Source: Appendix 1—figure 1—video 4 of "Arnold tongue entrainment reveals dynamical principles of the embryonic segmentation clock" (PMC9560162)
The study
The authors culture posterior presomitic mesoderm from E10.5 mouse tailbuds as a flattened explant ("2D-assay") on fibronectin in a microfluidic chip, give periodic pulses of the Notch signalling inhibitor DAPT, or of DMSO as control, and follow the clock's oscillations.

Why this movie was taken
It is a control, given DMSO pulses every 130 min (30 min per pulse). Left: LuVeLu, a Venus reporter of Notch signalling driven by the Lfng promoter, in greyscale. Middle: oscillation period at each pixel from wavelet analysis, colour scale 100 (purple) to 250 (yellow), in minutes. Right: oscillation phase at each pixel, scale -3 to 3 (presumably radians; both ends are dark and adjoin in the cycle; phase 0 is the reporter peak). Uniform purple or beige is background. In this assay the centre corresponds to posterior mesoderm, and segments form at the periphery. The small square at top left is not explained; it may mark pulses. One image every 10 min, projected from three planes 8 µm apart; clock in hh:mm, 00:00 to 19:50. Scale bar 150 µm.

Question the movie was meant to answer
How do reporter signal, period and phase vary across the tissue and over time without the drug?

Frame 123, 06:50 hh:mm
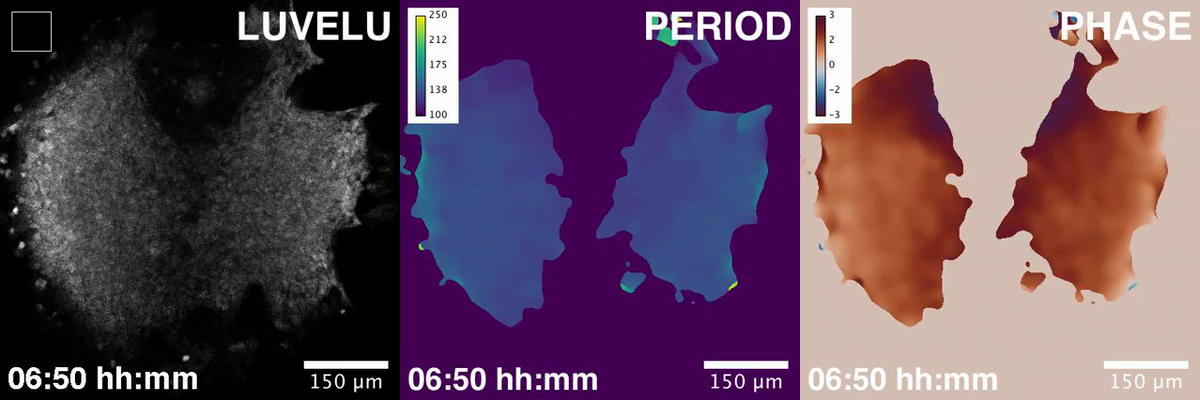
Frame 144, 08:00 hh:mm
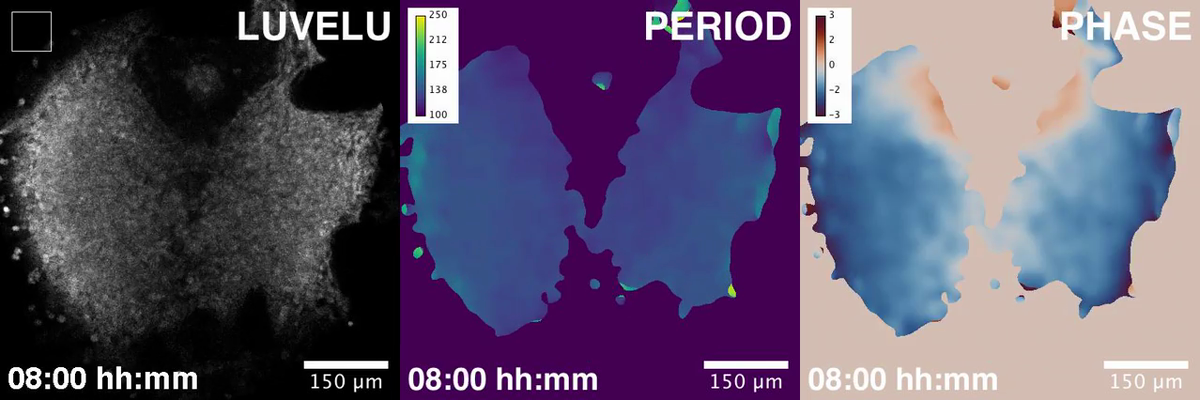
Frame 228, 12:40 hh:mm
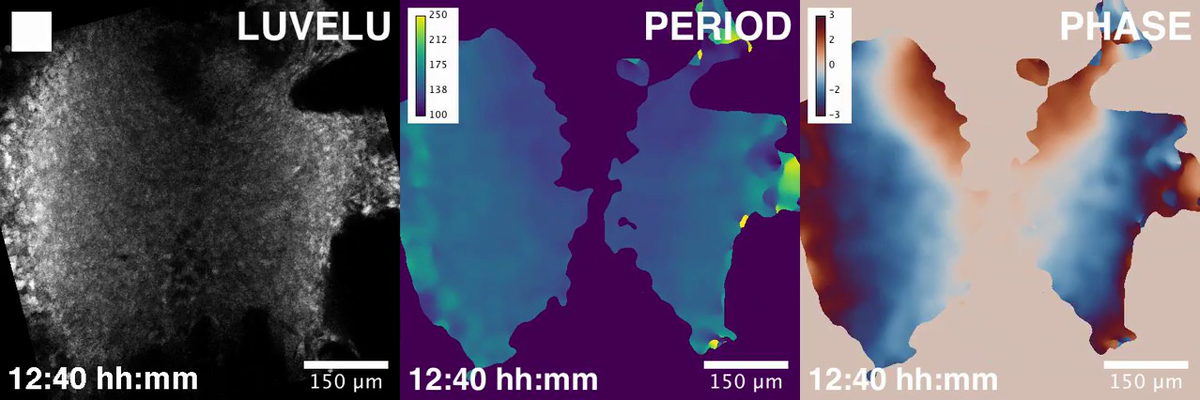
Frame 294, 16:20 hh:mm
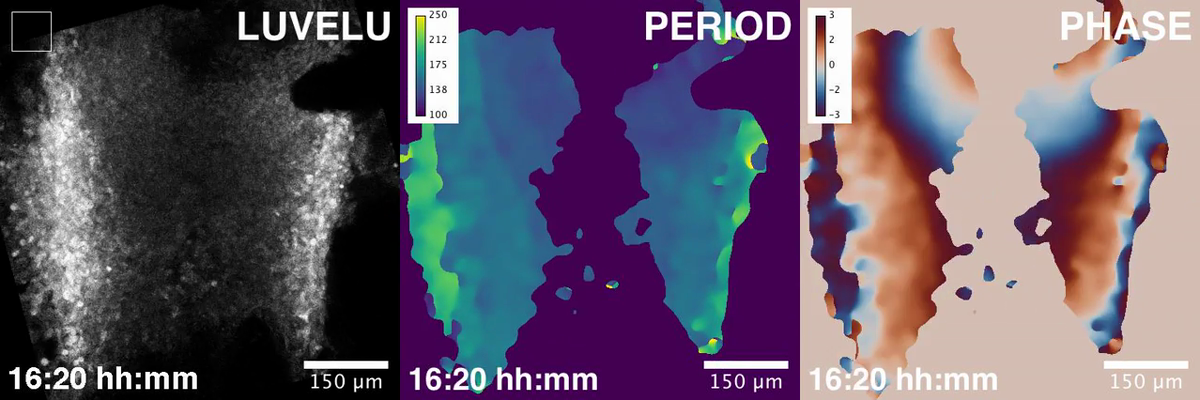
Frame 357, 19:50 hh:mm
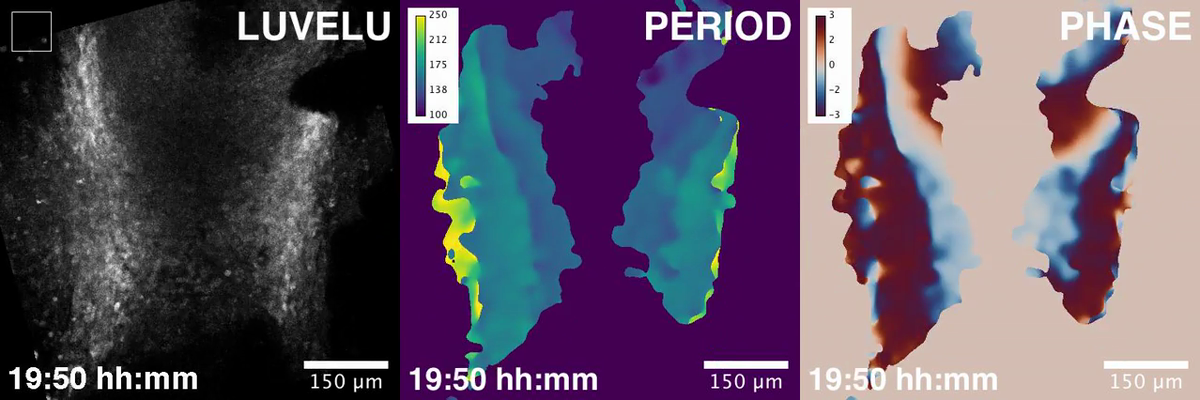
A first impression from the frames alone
The LuVeLu stripe repeatedly ends inward at a straight, sharp edge that appears to stand still before the next edge forms further in. In the close-ups at 13:30, 14:10 and 14:40, bright cells meet dim cells at a nearly straight border only a few cells wide, and its position barely changes. Similar edges appear at about 11:20-12:20, slightly further out, and at 16:20-17:00, further in. A passing clock wave should give a graded, moving border, which is what the inner tissue shows. A sharp, stationary inner edge that jumps once per cycle looks more like a prospective segment border being fixed. The notes report no visible segment boundary, so this could be a molecular boundary without a morphological cleft. Alternatives are slow Venus decay behind a wave that stalls as period lengthens, or display saturation sharpening the edge.

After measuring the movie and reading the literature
Clock stripe's inner edge advances in steps
In flattened mouse tail cultures the inner edge of the bright clock-reporter band moves inward mainly in one step of roughly 20-60 micrometres per clock cycle, and in the movie studied it nearly stands still between two such steps, as the known Lfng stripe at the front of the tissue or a slowing clock wave would be expected to do.

The deciding test, LuVeLu with Mesp2, Tbx6 or brightfield in this same explant, cannot be run: the movie has none of them. So the edge's behaviour is seen, while its meaning as a prospective border is untested.

The mouse segmentation clock sweeps anteriorly, slows, and leaves a Lfng stripe where segments form; in this explant anterior is the periphery. On the left flank the stripe's inner edge moved inward 27 px at 14.7-15.7 h and 22 px at 17.3-18.3 h, about 40-50 µm each, and drifted 1.5-2.5 px/h between. After following the tissue by optical flow, which passed a known-shift control, plateaus stayed at 68-71 and 99-102 px in all three bands. Saturation is small.

Much of the description is narrower than stated. Repeated jumps occur in 6 of 8 flanks and 3 of 4 LuVeLu explants, but only 7 of 14 intervals between jumps are near-stationary; the other DMSO control first slides outward at 15-17 px/h and the 170-min DAPT sample has no clear jumps. The 11:20-12:20 edge moves outward and the third plateau advances. The transition is usually 18-54 µm wide.

Stepping does not require a fixed border: smooth models, with or without arrest, make staircases of similar strength, though they fit poorly. Venus decay was not measured.

I then tested Mesp2-GFP in another movie. On one DAPT flank its inner edge advanced in three steps of 19-40 µm, against 0.07 expected from a noisy steady edge; control flanks advanced more smoothly, with one to three jumps, and the remaining DAPT measures did not beat the null. This fits a stepwise segment programme in the assay but comes from different explants.

The most economical reading, by inference, is the known anterior behaviour: a last prolonged peak or stripe per cycle. Lfng has a separate enhancer for such a stripe, and earlier LuVeLu work in this assay describes peripheral slowing with Mesp2 at the periphery. The outer limit later crosses the old inner-edge position, but too fast to be good evidence.

The source text could not be read. Figure 2-figure supplement 1C shows LuVeLu just central to morphological boundaries; none of the five figures viewed plots edge position. What is left as new is live step timing and size in few samples: a modest case of a known kind.

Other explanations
Not mutually exclusive, so the figures do not sum to 100%; all are inference.
1. The inner edge is itself a molecular segment border fixed in the tissue (about 15%). For: two plateaus fixed to tissue in most bands; Mesp2-GFP steps in another explant. Against: only 7 of 14 intervals near-stationary, third plateau advances, smooth models give staircases. The stripe's outer limit does reach the old inner-edge position by about 19-19.5 h, but it sweeps through at about 20 px/h and so would reach any position there; weak evidence.
2. Smooth moving envelope times near-synchronous oscillation (about 20%). For: reproduces much of the staircase. Against: data plateaus look flatter, and rows 205-245 are narrower (18-20 versus 31-39 px), though the other bands are similar or mixed.
3. Slow Venus decay: may lengthen plateaus; not measured.
4. Saturation: disfavoured.
5. Tissue or stage drift: disfavoured by the tissue-frame repeat, though optical flow may partly follow expression rather than cells.

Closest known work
Nearest opened: PMC2776510 (passages). Mouse Lfng has a cycling caudal domain and a separate B-block stripe, stable in the cranial compartment of s-I. Same: cyclic signal becoming a stable anterior stripe. Left as new: live timing and size of inner-edge advance in a 2D explant, in few samples.
PMC4752819 (passages): LuVeLu kymograph in the same 2D assay, peripheral slowing, Mesp2 at the periphery once oscillation ceases. No stepwise inner edge in the passages I read; its kymograph images were not viewed.
Abstract openings only: PMC11643631 (zebrafish clock waves arrest at each forming segment); PMC5847612 (Erk border regresses stepwise in zebrafish); PMC10102234 (Ripply/Tbx6 dynamic-to-static conversion, zebrafish); PMC5953544 (Tbx6 anterior limit defines the mouse border).

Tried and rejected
Staircase as proof of a discrete switch: non-diagnostic. Maximum log-gradient as edge marker: locks onto fixed bright-cell texture. Trough/peak ratio as a sharp arrest marker: changes gradually. Saturation: not the cause. Inner edge sharper than outer: outer widths 5-34 px, no claim. Mesp2-GFP jump count in the fast-moving DAPT flanks: 3 of 4 measures fall within the noise null (95th percentile 4-5 jumps), so only the bottom-flank half-level measure counts there.

